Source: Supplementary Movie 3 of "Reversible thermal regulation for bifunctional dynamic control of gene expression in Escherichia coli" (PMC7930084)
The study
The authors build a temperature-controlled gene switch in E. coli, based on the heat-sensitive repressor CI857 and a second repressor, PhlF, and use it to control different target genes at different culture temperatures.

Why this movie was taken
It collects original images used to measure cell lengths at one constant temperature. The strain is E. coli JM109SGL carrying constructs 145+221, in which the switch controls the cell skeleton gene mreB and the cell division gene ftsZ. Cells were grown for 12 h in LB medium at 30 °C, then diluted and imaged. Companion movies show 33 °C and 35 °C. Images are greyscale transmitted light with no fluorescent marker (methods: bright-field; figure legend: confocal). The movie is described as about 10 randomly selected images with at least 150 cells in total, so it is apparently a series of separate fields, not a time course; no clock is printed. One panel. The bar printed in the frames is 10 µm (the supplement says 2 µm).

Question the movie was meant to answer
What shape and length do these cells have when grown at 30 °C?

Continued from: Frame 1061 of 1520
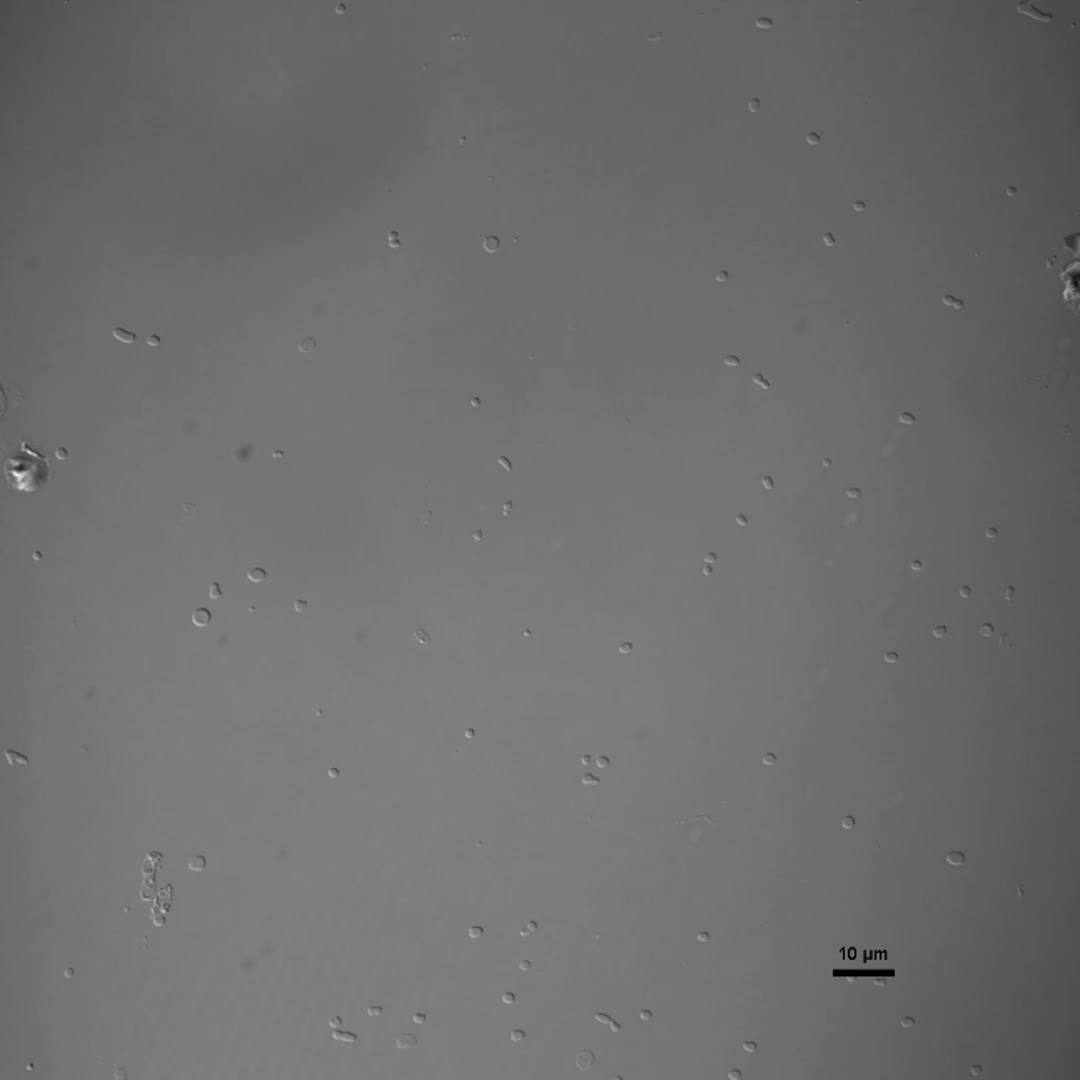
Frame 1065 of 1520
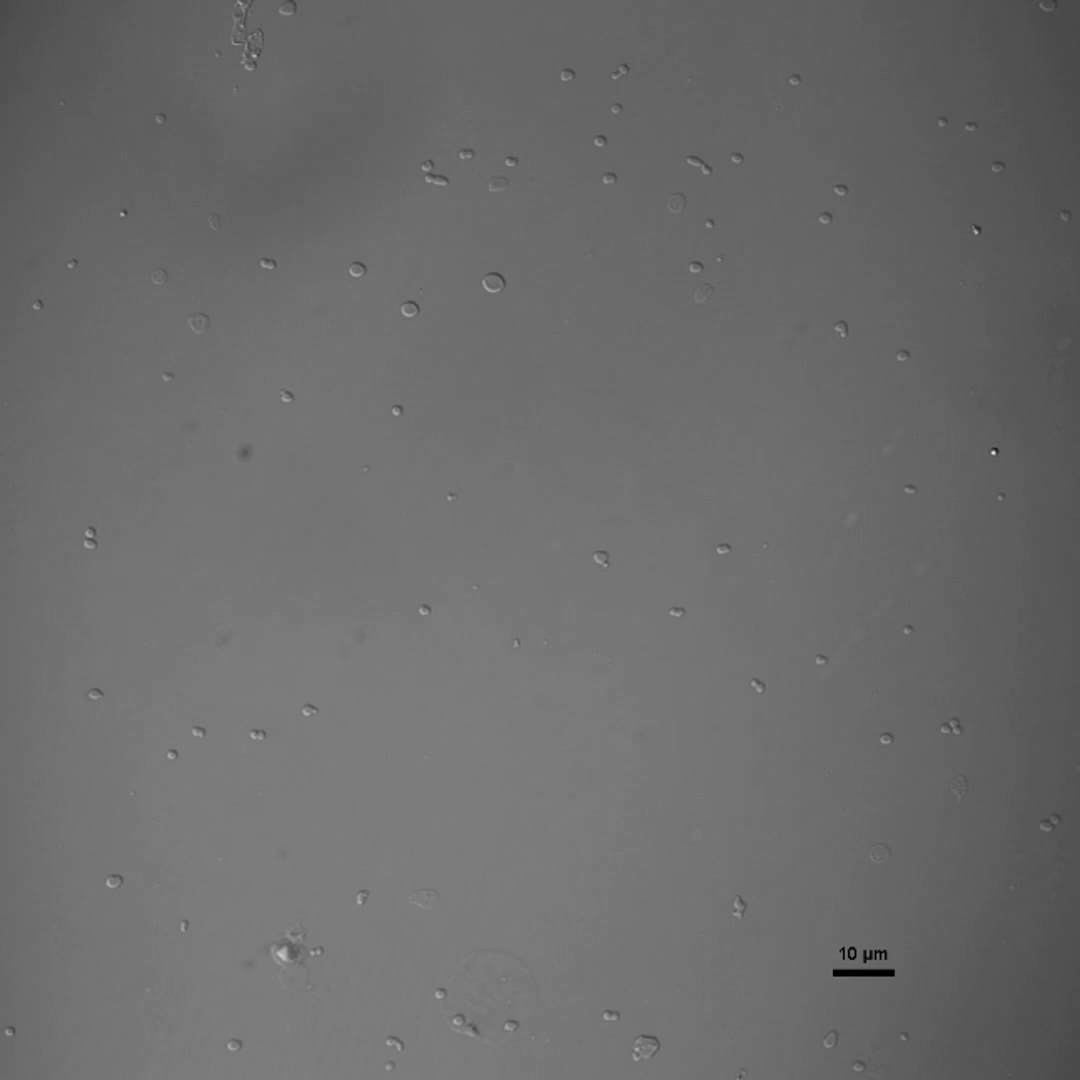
The cells in the upper part of this view are not new. The microscope moved to a neighbouring area that overlaps the last one, so the grainy clump and about 20 cells beside it appear twice. Between the two images these cells kept their spacing, orientation and outlines, including a doublet and a row of lobes. They are probably stuck to the slide, with no detectable growth or division, though the time gap is unknown. I treated each new view as different cells; here, counting the shared ones twice would bias the length distribution.

The genuinely new cells are still short and round, mostly about 1.5–2.5 µm across, with no long rod. One sphere reaches about 3.7 µm, the widest convincing cell so far, which strengthens the case for lost width control, probably from low MreB. A three-lobed cluster could come from divisions in different planes, and a broad cell with a tiny attached body from off-centre division, although touching cells could mimic both.

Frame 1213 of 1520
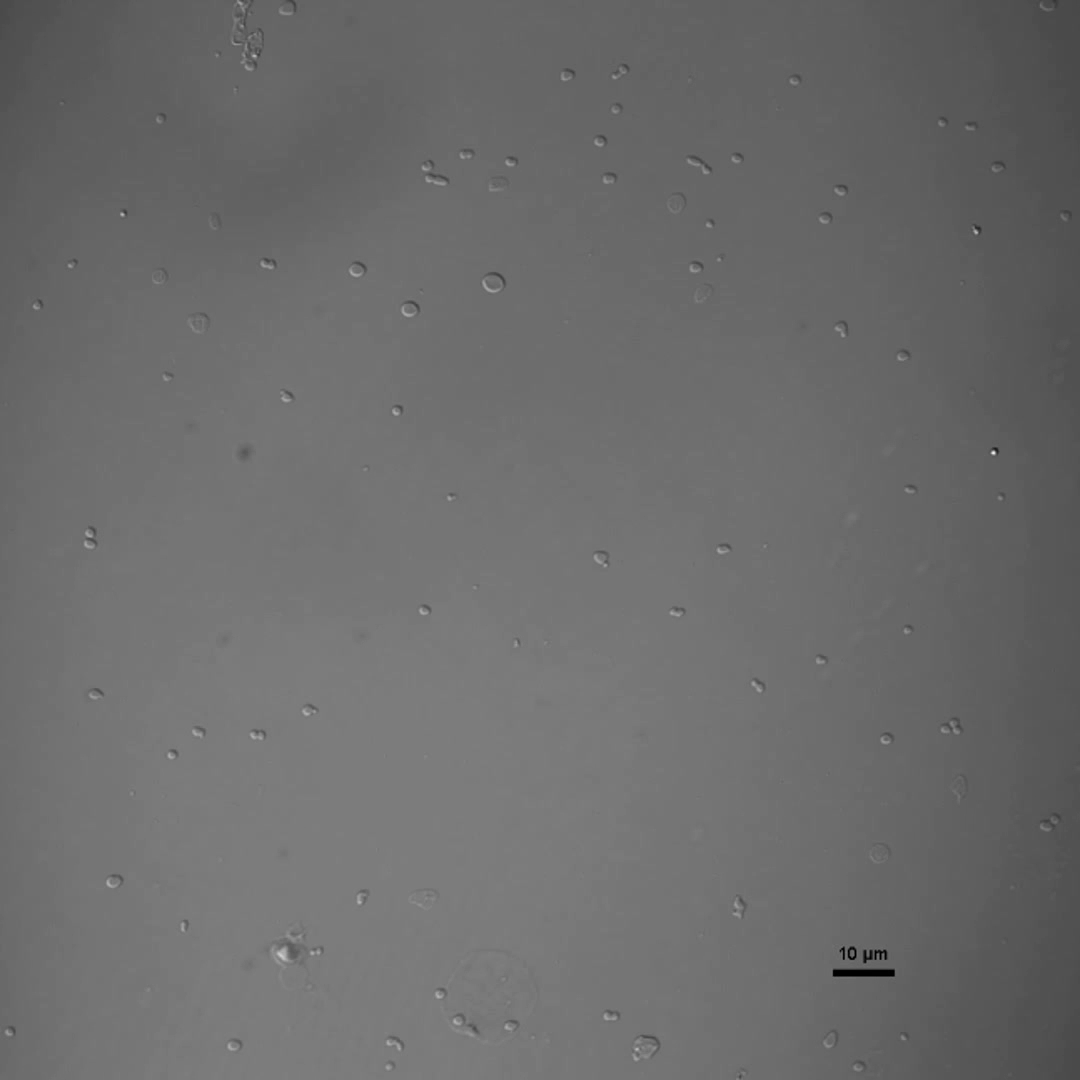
The cells did not visibly change: every sphere, doublet and cluster keeps its outline and place because this is the same field held as a still. It adds no cells to the 30 °C length distribution and no evidence about growth, division or lysis rate.

The settled image does sharpen the pale bodies. About ten are now distinct against roughly 60 dense cells, and many are 3–3.5 µm wide, close to the largest dense sphere. That match suggests ghosts, envelopes of swollen cells that have lost their cytoplasm; one has a tail-like point. In other *E. coli* work, cells lacking MreB keep widening and can eventually lyse. If that happened here, the widest cells would be under-represented among intact ones, but no cell is caught lysing.

A faint ring about 15 µm across, with three small cells along its rim, is now clear. It is probably a droplet or collapsed membrane rather than one giant bacterium.

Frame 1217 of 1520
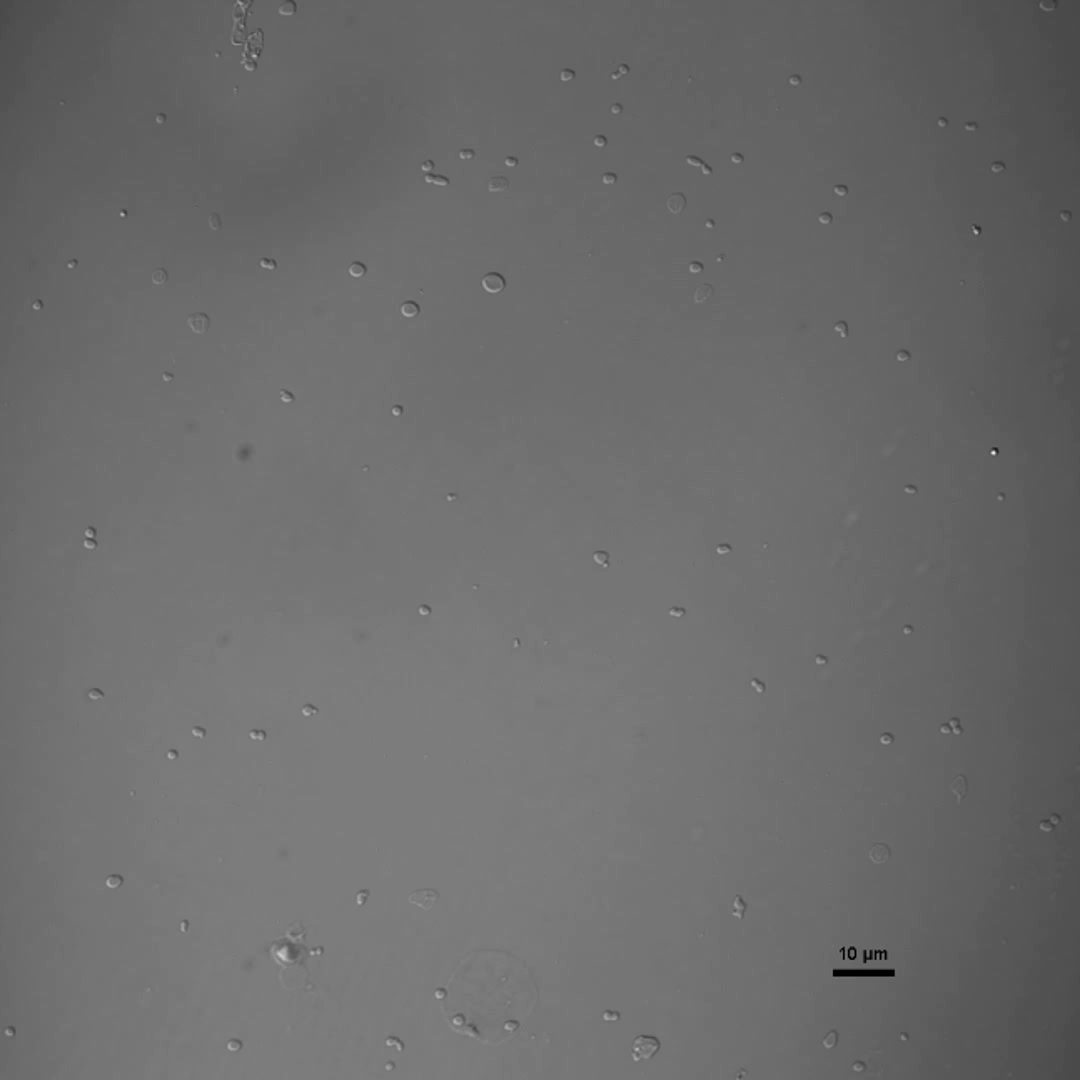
The cells did not visibly change: every sphere, doublet and pale body keeps its outline and place, because this is the same field held as a still. It adds no cells to the 30 °C length distribution and no evidence about growth, division or lysis.

The proportion of waisted cells is still informative. Roughly ten of about 60 dense cells or groups are two-lobed, most with near-equal halves, though one pair joins a short lobe to a longer one. *E. coli* entering stationary phase usually finish dividing and separate, so this many doublets is not what simple starvation shortening predicts. More probably, FtsZ still starts constriction in these widened cells, while closing the septum or splitting the wall between daughters is slow. A still cannot separate slow division from a culture that was still growing when sampled, and some pairs may only be touching.

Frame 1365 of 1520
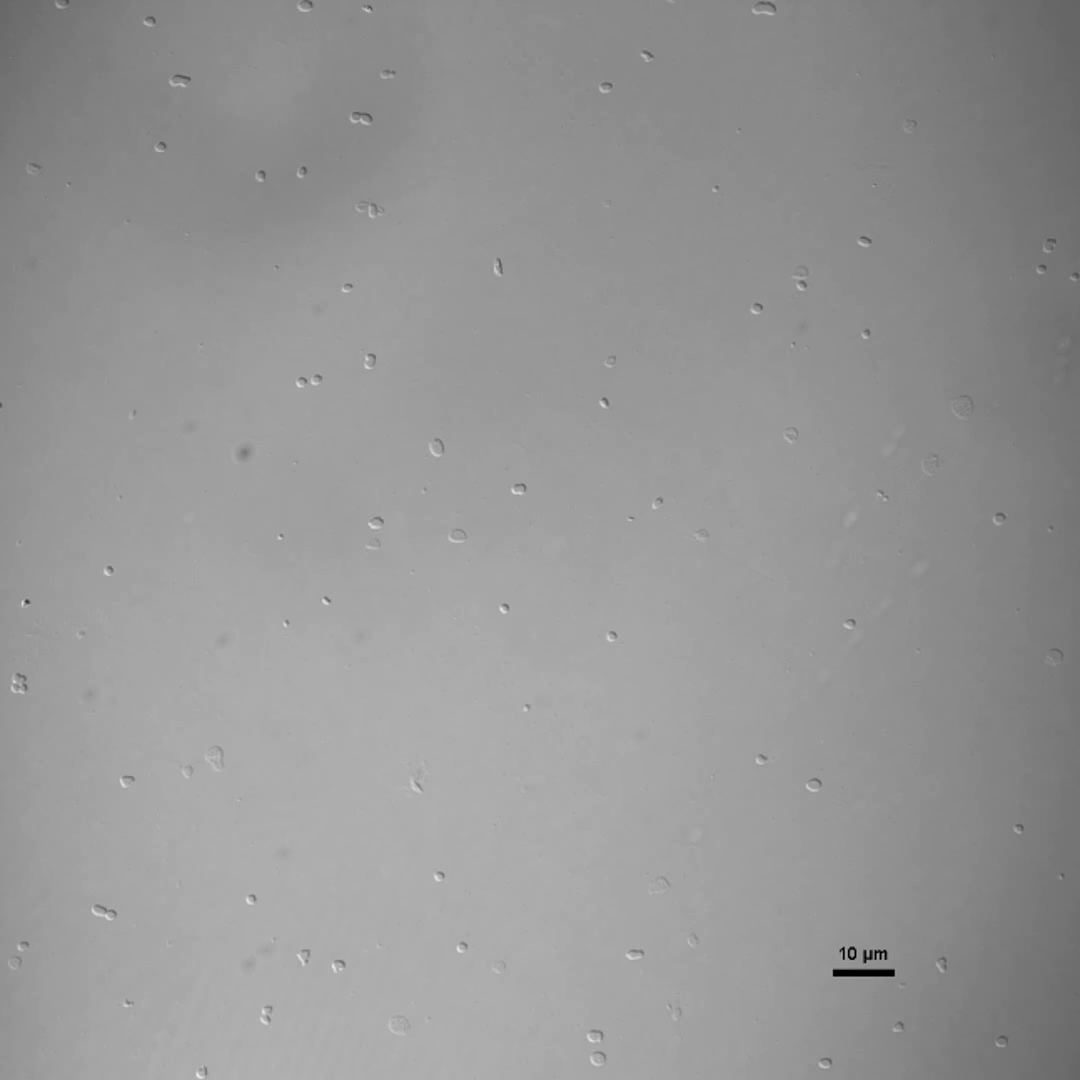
The 30 °C population stays short and round in a new field that shares no recognisable cells with the last. Most cells are spheres or ovals about 1.3-2.5 µm across; a few short rods or waisted cells reach 3-4 µm, and there is no filament.

One group adds to the evidence on division plane: four small lobes packed two by two, in a block about 2.5 by 3.5 µm. Rods dividing across one fixed axis would normally leave a row, like the earlier four-lobed one. In other *E. coli* work, spherical mutants can place successive septa at right angles, because a round cell has no strong long axis to orient the FtsZ ring. Low MreB with working FtsZ probably explains this tetrad, though two doublets lying side by side would look the same. A roughly 4 µm pair with one long and one small lobe repeats the uneven division pattern. Pale, probably emptied bodies recur, but no lysis is seen.

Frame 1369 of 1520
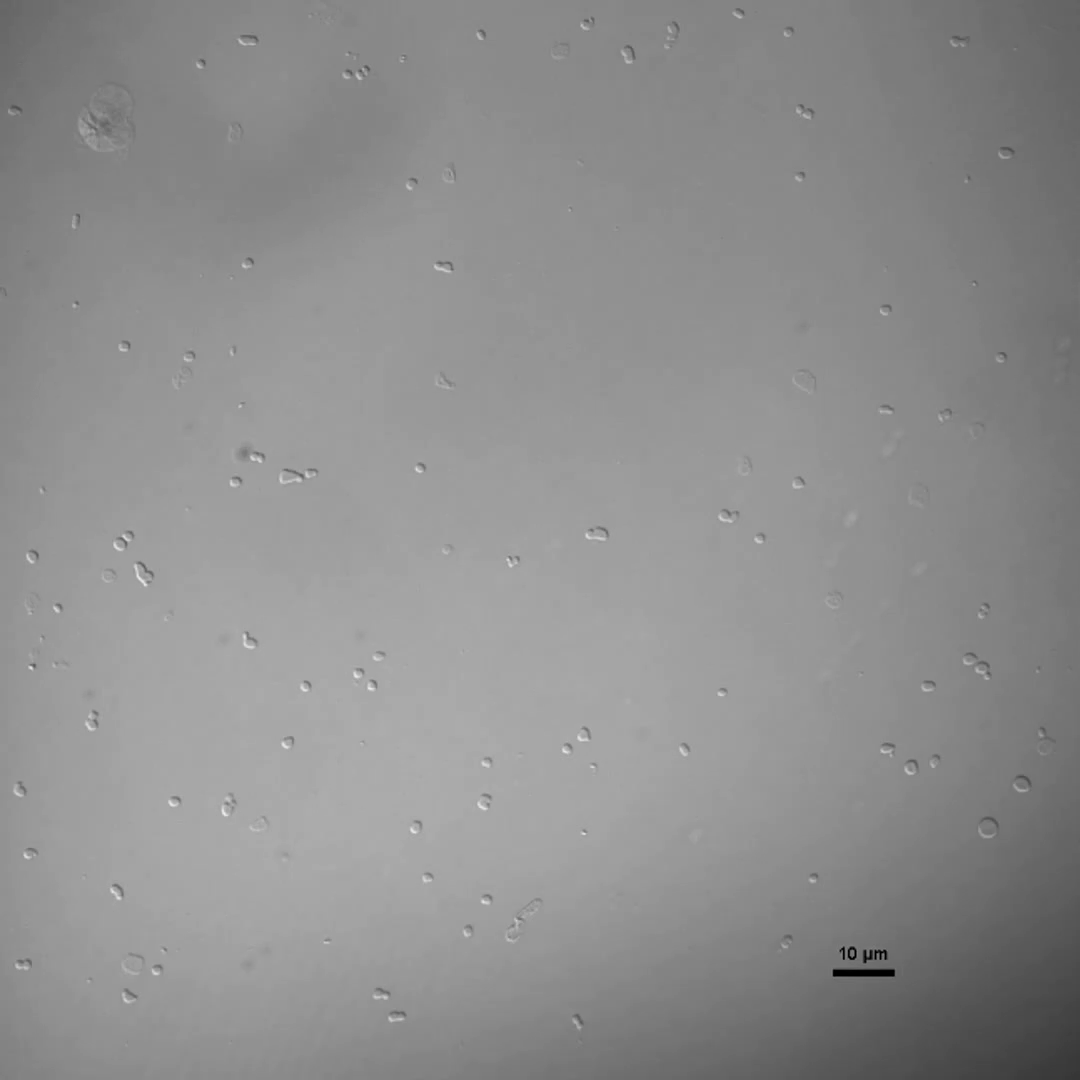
The 30 °C population remains short and rounded in another field, with no recognisable cells from the last one and no single cell followed through a change. Most cells are about 1.3–2.5 µm across, and two spheres reach roughly 2.8 and 3.3 µm, again fitting lost width control from low MreB.

Two pale structures support the idea that such bodies are emptied cells. One, about 8–9 µm long, narrows sharply between two lobes, like a dividing cell or chain whose envelope kept its shape. Another pale sphere touches a small dense cell; if they are sisters, the septum probably sealed before one lost its cytoplasm, protecting the other. Chance contact is possible, and no lysis is seen.

A wedge-shaped cell of about 4 µm, wide at one end and tapered toward a small neighbour, suggests uneven wall growth. A row of two larger lobes and one tiny one repeats the unequal division pattern, probably from off-centre FtsZ rings.

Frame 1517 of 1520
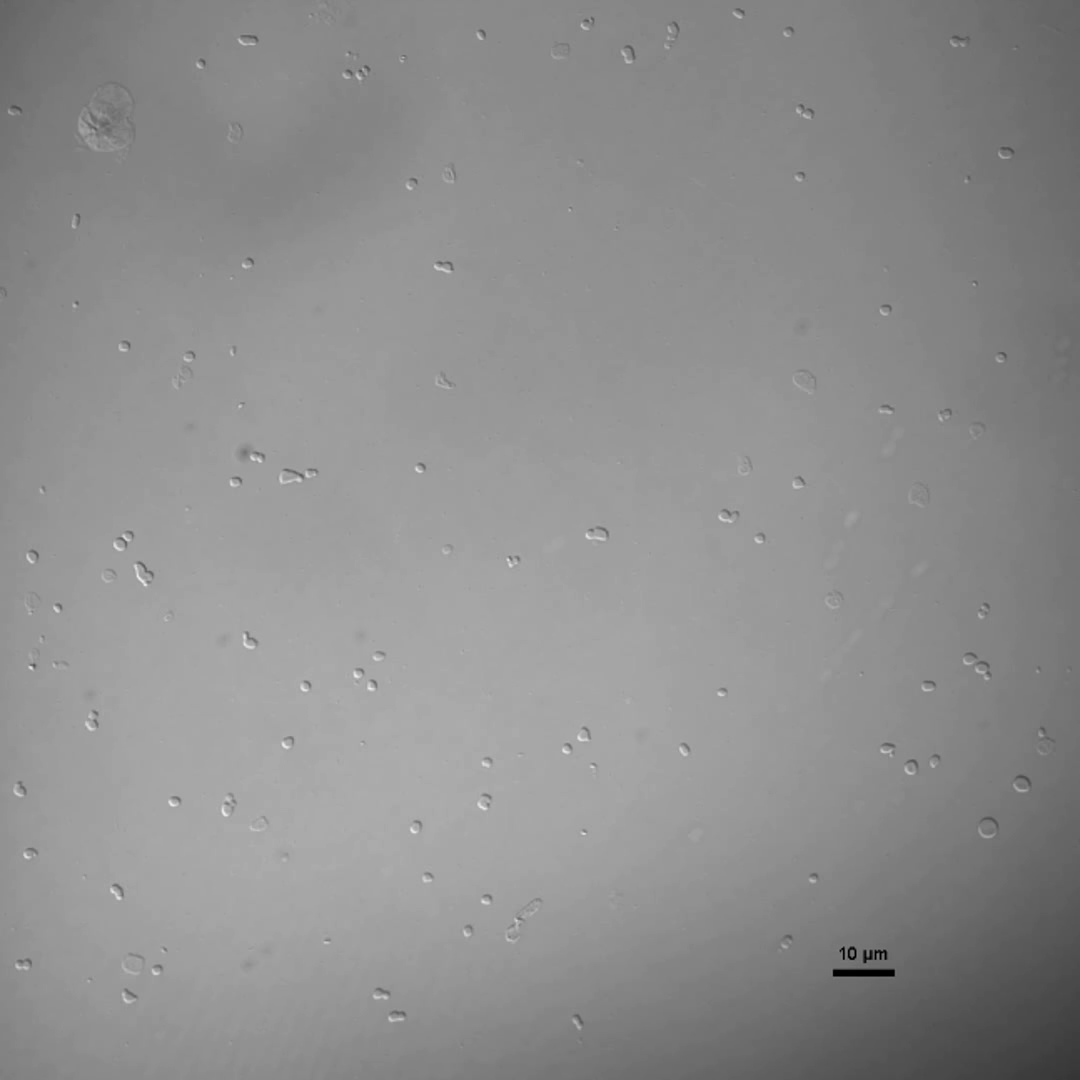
The cells did not visibly change: every sphere, doublet and pale body keeps its outline and place because this is the same field held as a still. The wedge-shaped cell and its small neighbour therefore cannot be called dividing.

The settled image strengthens the case for emptied cells. About 20 pale bodies stand beside roughly 80 dense cells or groups, and one pale envelope encloses a smaller round outline, perhaps a membrane vesicle or collapsed cytoplasm inside a leftover wall. Rounding could carry a cost in survival, but the companion 33 °C movie also contains pale, apparently emptied rods, so such bodies are not specific to round cells, and no lysis is seen.

Across the fields, the answer for 30 °C is consistent: cells are mostly spheres or ovals about 1.3–2.5 µm across, with doublets of 2.5–4 µm and only rare longer rods. At the same printed scale the companion cells are mostly rods at 33 °C and long filaments at 35 °C, so the rounding goes with temperature in this strain. Active FtsZ with weak MreB remains the likeliest explanation, but neither protein was measured, and only the parent strain at 30 °C could tie the shape to the switch.

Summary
In *E. coli*, MreB guides side-wall growth and keeps the cell a rod, while FtsZ forms the ring that divides it. Here a thermal switch built on CI857 and PhlF controls both genes, so temperature should set the balance between elongation and division. The movie samples that balance after 12 h at 30 °C. It shows ten held fields, one overlapping its neighbour (frames 1061 and 1065), so no cell is seen growing, dividing or lysing, and frame number is not biological time.

Cells are mostly spheres or ovals about 1.3–2.5 µm across throughout (frames 1–1517). Waisted doublets recur from frame 153, a rod of about 7 µm appears at frames 609–757, and one sphere reaches about 3.7 µm at frame 1065. Pale, probably emptied bodies recur in most fields, about 20 of them in the last (frame 1517). The likeliest cause is weak MreB with working FtsZ, but neither protein was measured, and excess MreB can also widen *E. coli* (PMC7029139).

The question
At 30 °C these cells are short and mostly round: spheres or ovals of about 1.3–2.5 µm, doublets of 2.5–4 µm, and rare longer rods. The form repeats across fields (frames 1, 453, 757, 1065 and 1517). Outlined automatically, cells and joined groups have a median length of about 2.4 µm and width of 1.8 µm, somewhat inflated by edge contrast; about 5% are more than twice as long as wide. The same measure in the companion 33 °C movie gives about 2.9 by 1.5 µm and 44%, and the 35 °C movie shows long filaments. The rods there have a plausible *E. coli* size only with the printed 10 µm bar, not the supplement's 2 µm. Absolute length remains approximate, because doublets can be counted as one cell or two and the overlapping fields share more than 20 objects. The shape follows temperature in this strain; showing that the switch is the cause needs the parent strain and protein measurements.

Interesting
1. Pale envelopes match the widest cells in size (frames 1213 and 1517). They could be ghosts of swollen cells that lysed, which would remove wide cells from the measurements. The 33 °C movie also has pale, emptied-looking rods, so a special survival cost of rounding is unproven. Confidence that they are emptied cells is moderate; membrane dye with propidium iodide, plus time-lapse at 30 and 33 °C, would test it.

2. Division geometry varies: rows of lobes (frame 757), a two-by-two tetrad (frame 1365) and unequal pairs (frames 301 and 1369). In Supplementary Movie 8, a cell prepared at 30 °C divides within about half an hour at 30 °C, and its daughters then elongate and constrict at a large angle to the first axis. Division therefore works at 30 °C and its axis can turn, which makes the tetrad more credible, although crowding or daughters swinging round could contribute. Off-centre septa from excess FtsZ remain a low-confidence idea; imaging labelled FtsZ, membrane and DNA in growing cells would test it, with DNA-free small cells indicating minicells.

3. One rod of about 7 µm, nearly 2 µm wide, lies among roughly 50 short cells (frame 757), and a curved rod of about 6 µm lies at the edge of another field (frames 913–1061). They could reflect cell-to-cell noise in the switch or loss of a construct. The rods are convincing, their cause a guess; single-cell reporters for both genes and plasmid-retention plating would separate these.

